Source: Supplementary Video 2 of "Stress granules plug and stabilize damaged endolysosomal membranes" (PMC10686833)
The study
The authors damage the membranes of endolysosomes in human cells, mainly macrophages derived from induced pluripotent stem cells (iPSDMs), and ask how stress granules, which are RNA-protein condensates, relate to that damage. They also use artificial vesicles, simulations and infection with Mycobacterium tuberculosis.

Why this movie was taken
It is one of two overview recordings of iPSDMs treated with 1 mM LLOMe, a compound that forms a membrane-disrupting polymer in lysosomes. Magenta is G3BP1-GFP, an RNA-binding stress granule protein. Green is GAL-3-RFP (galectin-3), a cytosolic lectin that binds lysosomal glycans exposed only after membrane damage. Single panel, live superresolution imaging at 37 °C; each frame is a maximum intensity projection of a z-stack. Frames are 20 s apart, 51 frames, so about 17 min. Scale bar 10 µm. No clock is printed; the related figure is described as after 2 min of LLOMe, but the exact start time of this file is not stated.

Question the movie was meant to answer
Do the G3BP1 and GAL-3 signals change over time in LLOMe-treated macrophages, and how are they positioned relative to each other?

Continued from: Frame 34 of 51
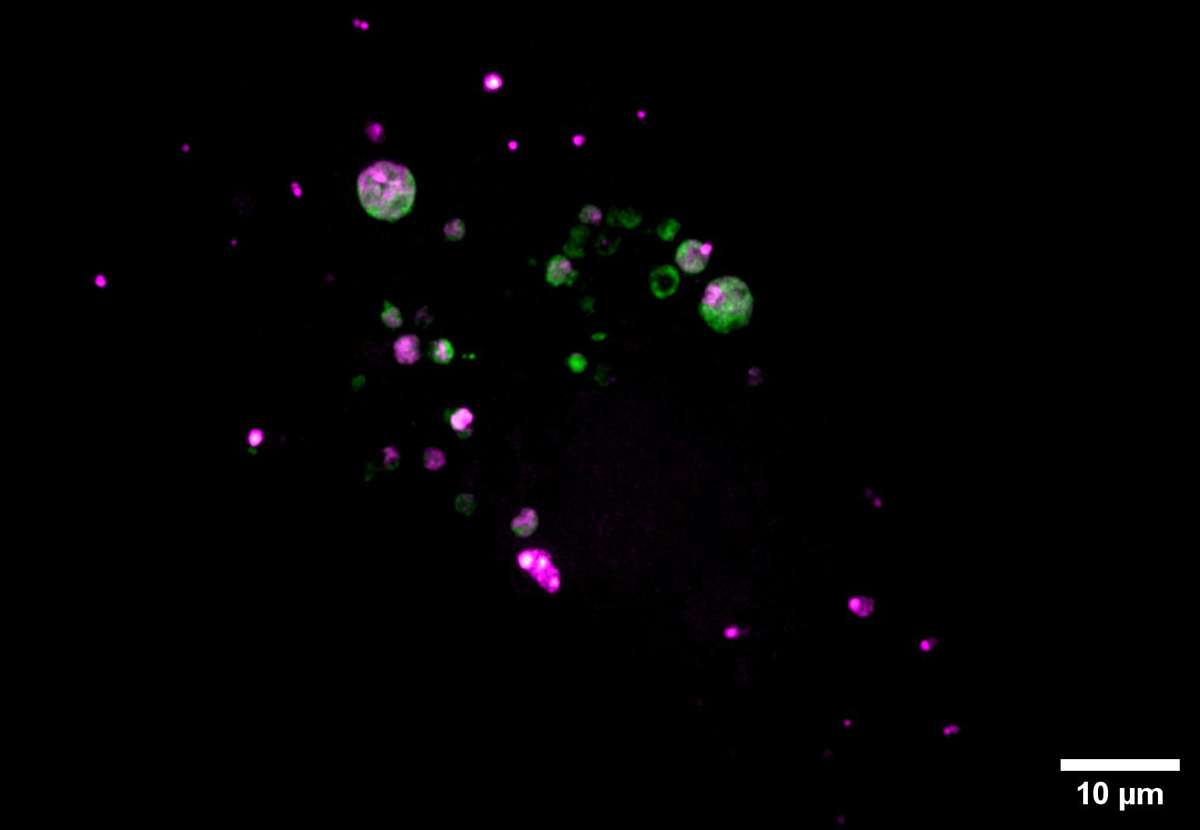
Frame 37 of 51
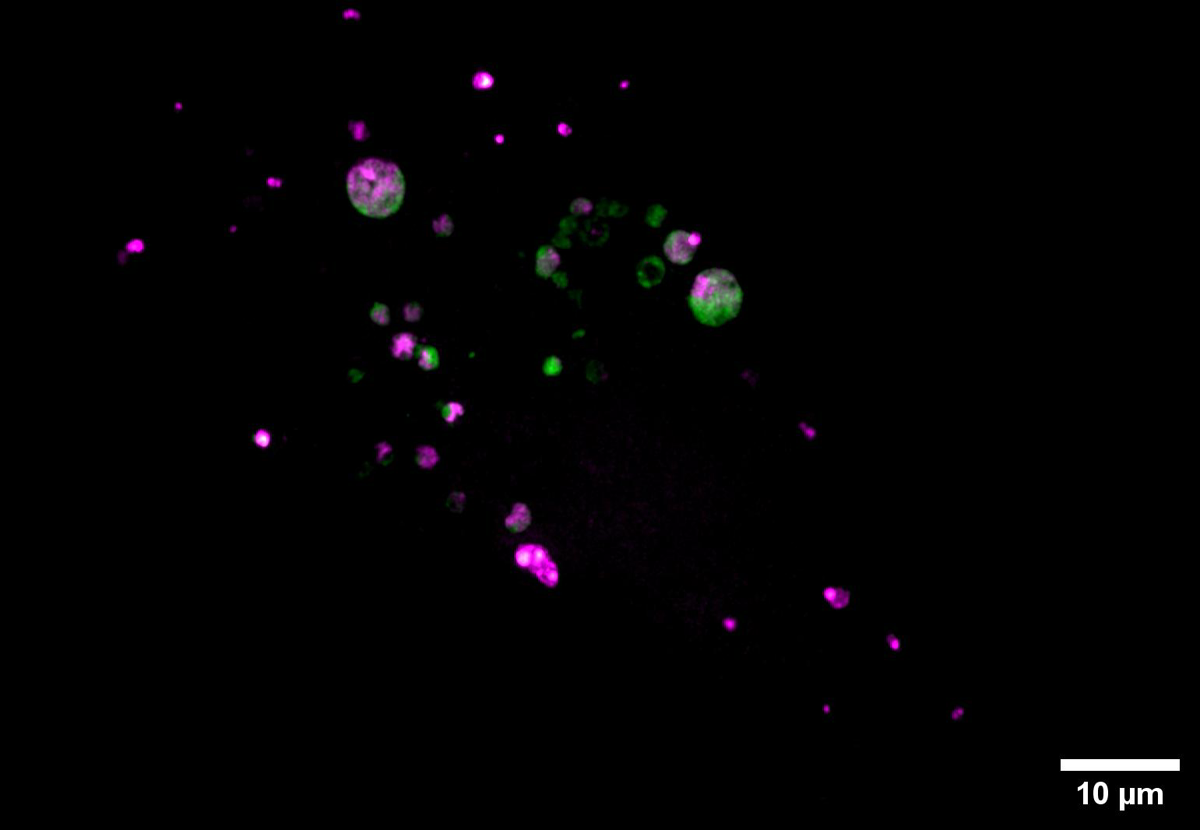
Injury now remodels endolysosomes already damaged, with no clear new rupture over this minute. The compartment that broke at about 10.7 min keeps both proteins, but they separate: G3BP1 settles toward one side and GAL-3 becomes a crescent on the other. A bright G3BP1 body nearer the largest older one changes from compact to notched within 40 s, with GAL-3 on the notch side. G3BP1 and GAL-3 therefore probably occupy distinct parts of the same organelle, as expected if a condensate sits at one patch while lectin holds glycans elsewhere; rotation could also produce these views.

The second injured organelle becomes lobed and G3BP1-dominated. On the large organelle GAL-3 keeps dimming over the whole profile, to about half its level two minutes ago, while G3BP1 holds steady, so G3BP1 now dominates without having advanced. The ring, which has no detectable G3BP1, loses a similar share of GAL-3, so displacement by a condensate is not needed to explain the loss. The compact GAL-3-rich organelle stays bright, so uniform bleaching alone is an unlikely cause; glycan resealing, lectin release or depth remain possible. The organelle beside the ring keeps its size and its one-sided G3BP1.

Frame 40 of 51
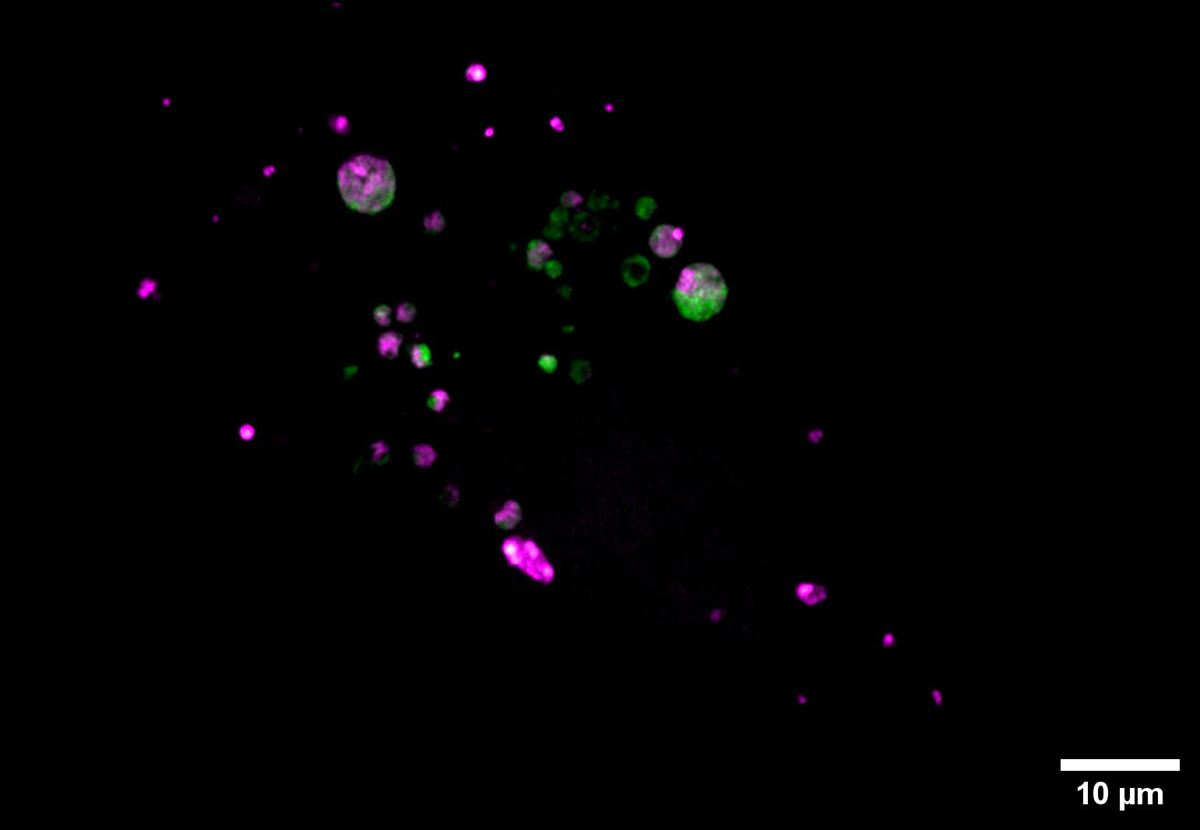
No clear new rupture pairs GAL-3 with G3BP1 during this minute; galectin-3 instead builds up on an endolysosome that was already faintly damaged. The compartment next to the compact GAL-3-rich organelle brightens by about 12.7 min and stays above its earlier level, without accumulating obvious G3BP1. Like the still-closed ring, it suggests that exposed glycans alone do not bring in a condensate, although focus could add to the gain, because GAL-3 flickers across the cell in these frames.

Where both proteins are present, they mostly stay segregated. The 10.7 min compartment keeps GAL-3 on one side and G3BP1 on the other, and beside the ring G3BP1 remains brightest on one face, though it begins to widen. The older G3BP1 body abutting an injured organelle has stayed with it for about six minutes as both moved, which favours attachment over chance overlap, while that organelle itself becomes richer in G3BP1, perhaps through separate local condensation.

The notched G3BP1 body becomes compact again, so the remodelling I described was probably partly rotation. The large organelle keeps its size and G3BP1-dominated profile, with weak GAL-3 still across it, so neither organelle nor condensate is visibly cleared.

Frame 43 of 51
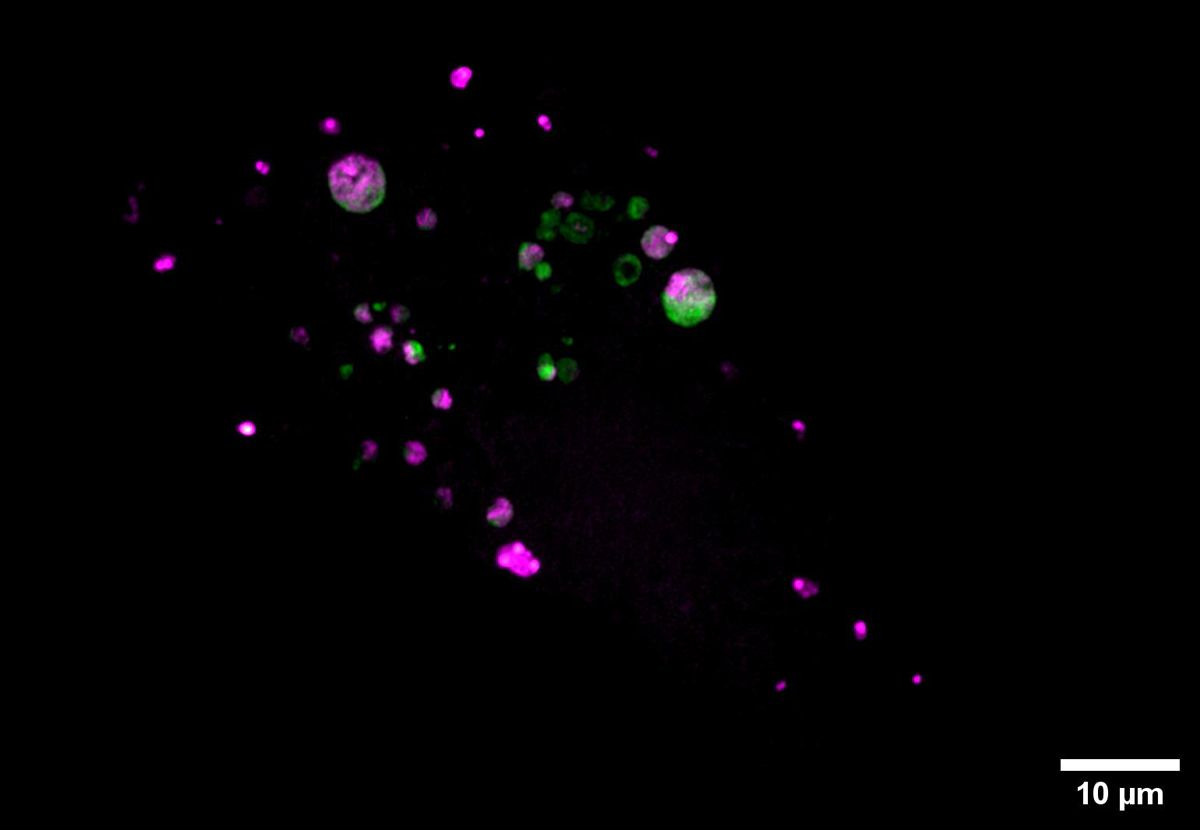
A new endolysosome appears injured, while others already damaged are remodelled. At 14 min, on the far side of the G3BP1-rich cluster from the cell centre, a small compartment shows a clear G3BP1 patch with only a faint GAL-3 crescent where neither was visible 20 s before. Dispersed G3BP1 has barely risen, so a breach seems likelier than a focal shift, with condensation again conspicuous before much GAL-3 is bound. Beside the ring, G3BP1 spreads over more of the large, GAL-3-filled organelle without any change in size, so the condensate is probably still growing.

In the faint GAL-3 group, the organelle with a dark centre becomes fuller and more evenly labelled, perhaps as GAL-3 reaches more glycans, while its G3BP1 stays weak. By about 13.7 min the compact GAL-3-rich organelle gains a second, dimmer lobe, either a newly damaged neighbour or one that moved into contact. At 14 min the brighter lobe shows a small area of G3BP1 overlap. The closed ring still lacks detectable G3BP1.

Beside the brightest G3BP1-rich organelle, a GAL-3 spot separates from a smaller neighbour that keeps G3BP1. A small damaged vesicle may be moving past it, or membrane may be splitting off.

The outermost older G3BP1 bodies shift roughly 1–2 µm inward relative to the injured organelles and carry no obvious GAL-3, so G3BP1 condensates do not by themselves indicate damage there.

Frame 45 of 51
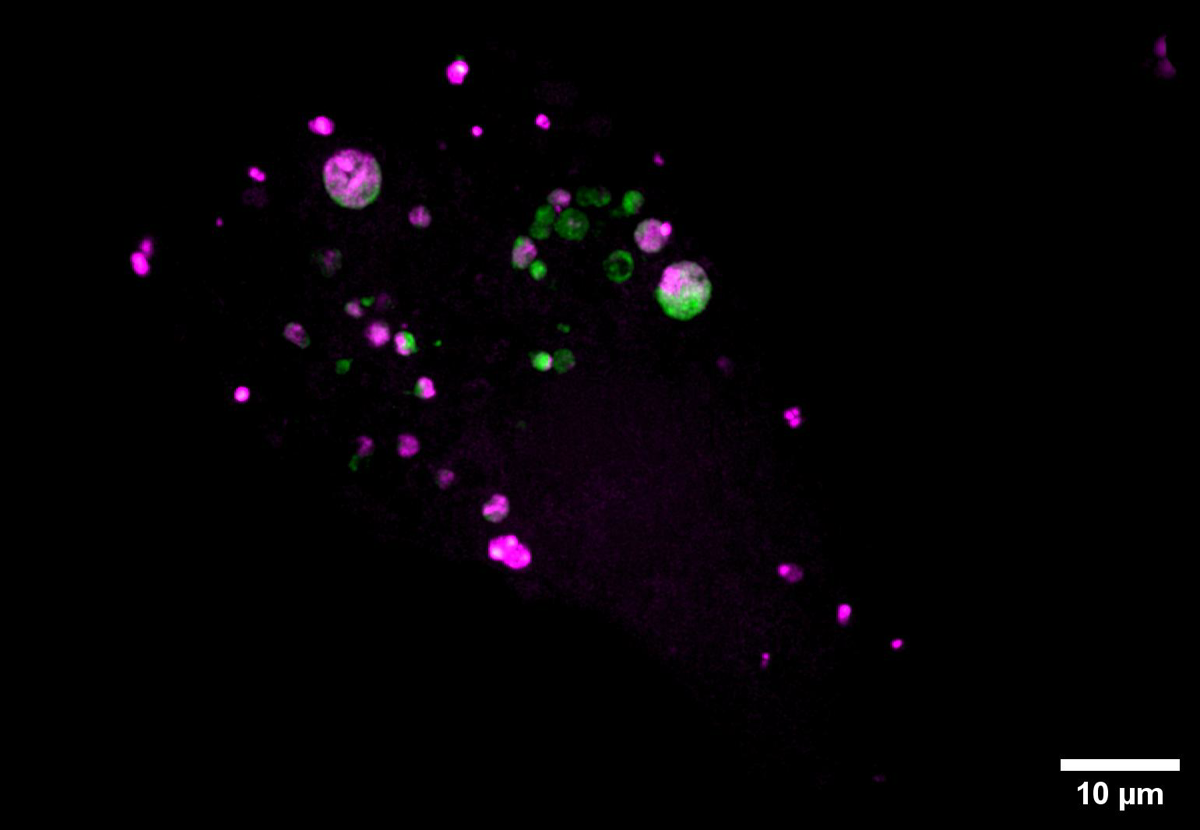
Rupture probably reaches another endolysosome, so damage has not fully plateaued. Between the large organelle and the G3BP1-rich cluster, a compartment about 2 µm across acquires faint GAL-3 and mottled G3BP1 within one 20 s step, at about 14.7 min. A very dim G3BP1 speck lies near that site beforehand, which could mean condensation precedes detectable glycan exposure. However, dispersed G3BP1 also becomes more visible across the cell body, so a focal shift may have revealed existing damage. The compartment first seen at 14 min strengthens in both signals, its G3BP1 staying well ahead of a GAL-3 rim. Beside the ring, G3BP1 now covers about half of the 5 µm organelle, leaving GAL-3 dominant on the opposite side.

The dimmer lobe of the compact GAL-3-rich organelle is gone within 20 s, making transient contact or rotation likelier than a newly damaged neighbour.

Peripheral G3BP1 bodies remain mobile: two come together at one edge, and three small ones at the opposite edge gather into a trefoil without visibly fusing. Bodies at the end of the cell away from the large organelle shift another 2–3 µm inward, consistent with retraction of that end. The large organelle persists, and the closed ring still lacks detectable G3BP1.

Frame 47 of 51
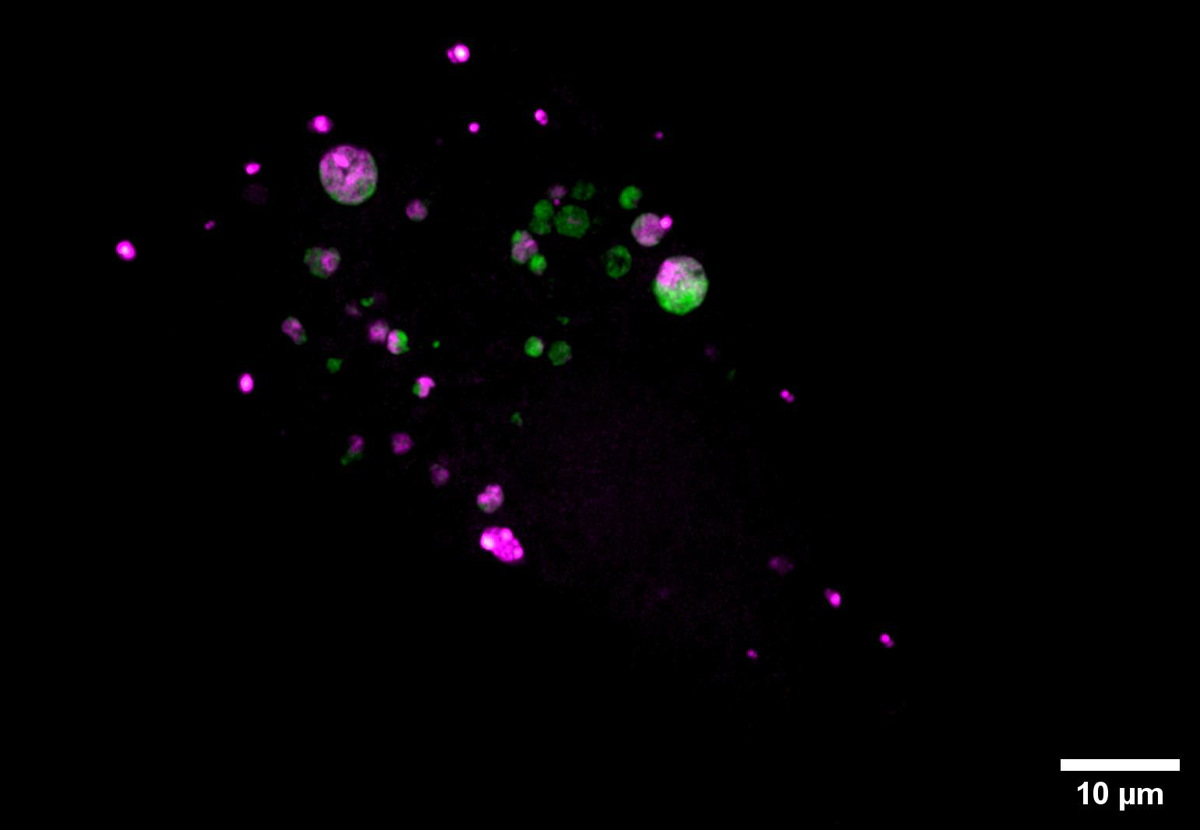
The newest injured endolysosome now shows that damage is still progressing. Between the large organelle and the G3BP1-rich cluster, its GAL-3 strengthens and its labelled profile widens from about 2 to 3 µm by 15 min. Its mottled G3BP1 gathers into a patch on one side, leaving GAL-3 dominant on the other. Dispersed G3BP1 fades over the same 40 s, so the focal shift I raised is a less likely explanation than a genuine breach, with condensation confined to one part of the organelle.

Two of the earliest injured organelles, the second and third, go the other way: both lose about a third of their G3BP1, with no gain in GAL-3, while neighbours hold theirs. They look blurred, so they are probably leaving the imaged depth, but condensate dissolution is possible.

Nearer the probable nucleus, a barely visible compartment gains GAL-3 as a faint crescent without detectable G3BP1. The GAL-3 ring becomes more mottled and still lacks it.

At one edge, two older G3BP1 bodies become a single compact body, perhaps by fusion, although one could overlie the other. Outlying bodies on that side and at the adjacent edge move outward while those opposite move inward, as if the whole cell were shifting toward the large organelle's side; stage drift could add to this.

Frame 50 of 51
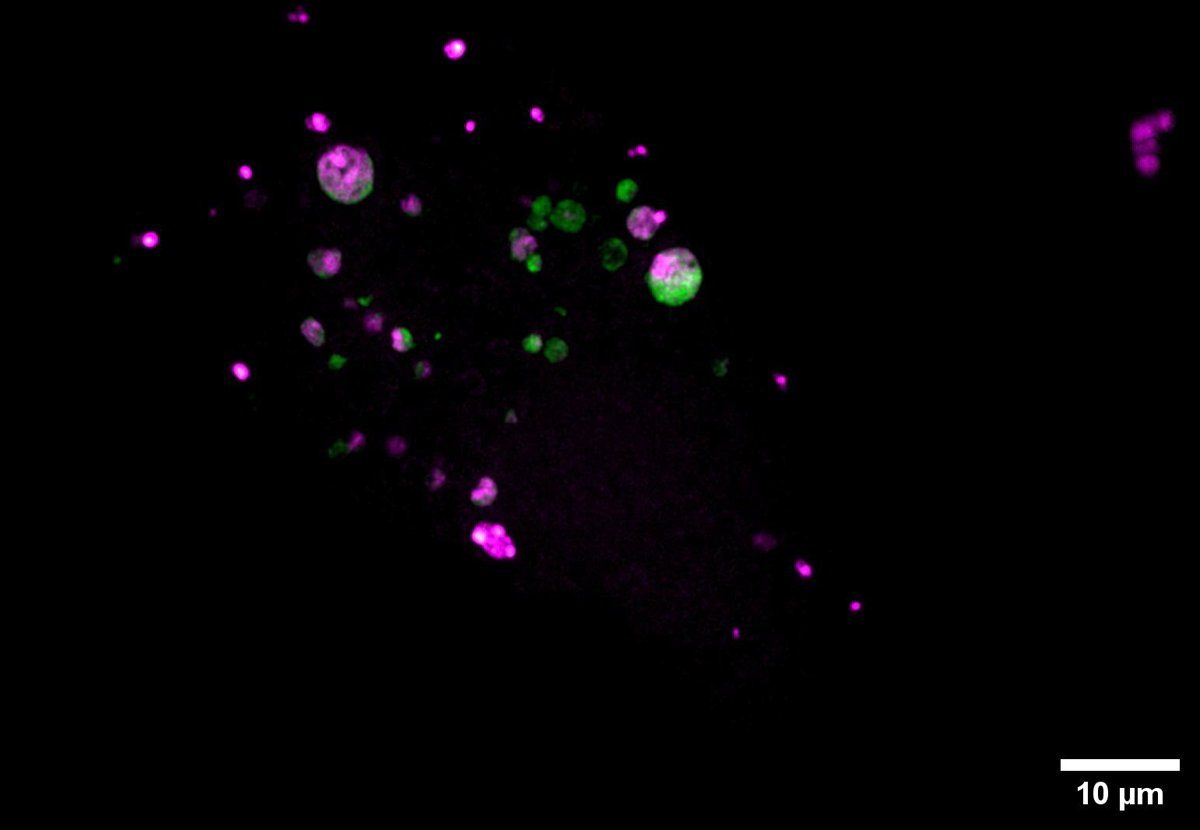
Most damaged endolysosomes still hold both G3BP1 and GAL-3, but a group on the large organelle's side is fading from view. One bright G3BP1 condensate with its GAL-3 crescent persists until about 16 min, then dims to a mottled remnant within 20 s. The second and third injured organelles continue their slower decline, to less than half the G3BP1 they carried two minutes earlier. Other organelles nearby stay bright, so bleaching is unlikely; these probably moved partly out of the imaged volume, though condensate disassembly cannot be excluded.

Injury still creeps forward. Across the probable nucleus from most damaged organelles, a faint GAL-3 spot strengthens into a patch just over 1 µm wide without clear G3BP1. The crescent near the nucleus gains a trace of G3BP1 overlap, perhaps delayed recruitment. On the newest injured organelle, G3BP1 covers more of the profile while GAL-3 stays roughly level, so the condensate is probably still growing. The closed ring still lacks detectable G3BP1.

Outlying G3BP1 bodies at opposite ends move 2–4 µm inward, so edge retraction is plausible, at least locally. The G3BP1 cluster appearing well outside the cell is probably drifting material or part of a neighbour.

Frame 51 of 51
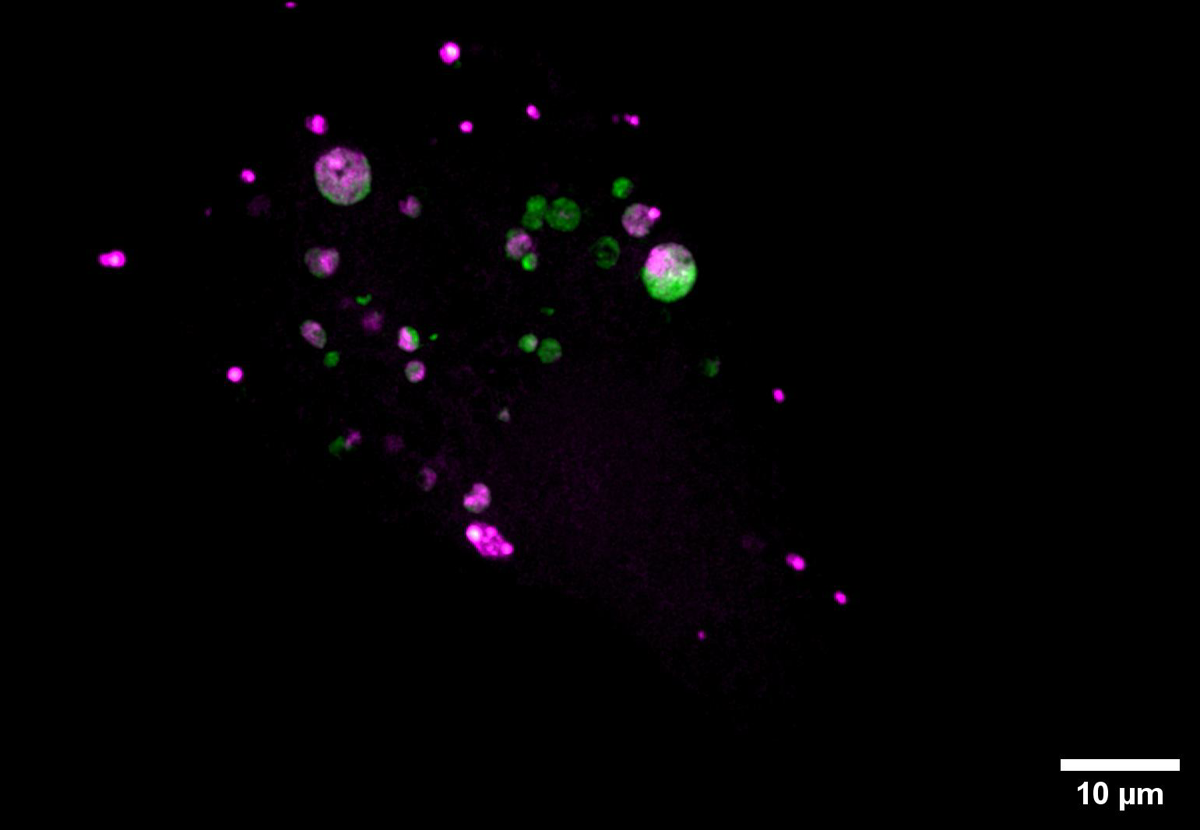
Recruitment holds steady at most organelles in the last 20 s, and one apparent loss may reverse. Beside the bright organelle split into G3BP1 and GAL-3 halves, a dim compartment regains both signals within one step while its bright neighbour barely changes. If this is the remnant from my last note, it was probably moving through the imaged depth, and rapid disassembly becomes unlikely. The second and third injured organelles do not recover and are now among the dimmest.

The large organelle remains intact with extensive G3BP1 and weak GAL-3 across its profile, clearest where G3BP1 is thinnest, while the closed ring still lacks detectable G3BP1. Over the movie, then, new G3BP1 patches often arise with GAL-3 and often persist on separate parts of an organelle, but exposed glycans alone do not guarantee condensation.

Outlying G3BP1 bodies move 2–4 µm outward near the large organelle, while those at the opposite end keep moving inward, as they have for several minutes. That end is probably retracting as the cell shifts toward the large organelle's side. One outward-moving body now covers the site of a faint GAL-3 spot, so apparent pairing can arise by chance. The G3BP1 cluster outside the cell is gone, favouring drifting material.

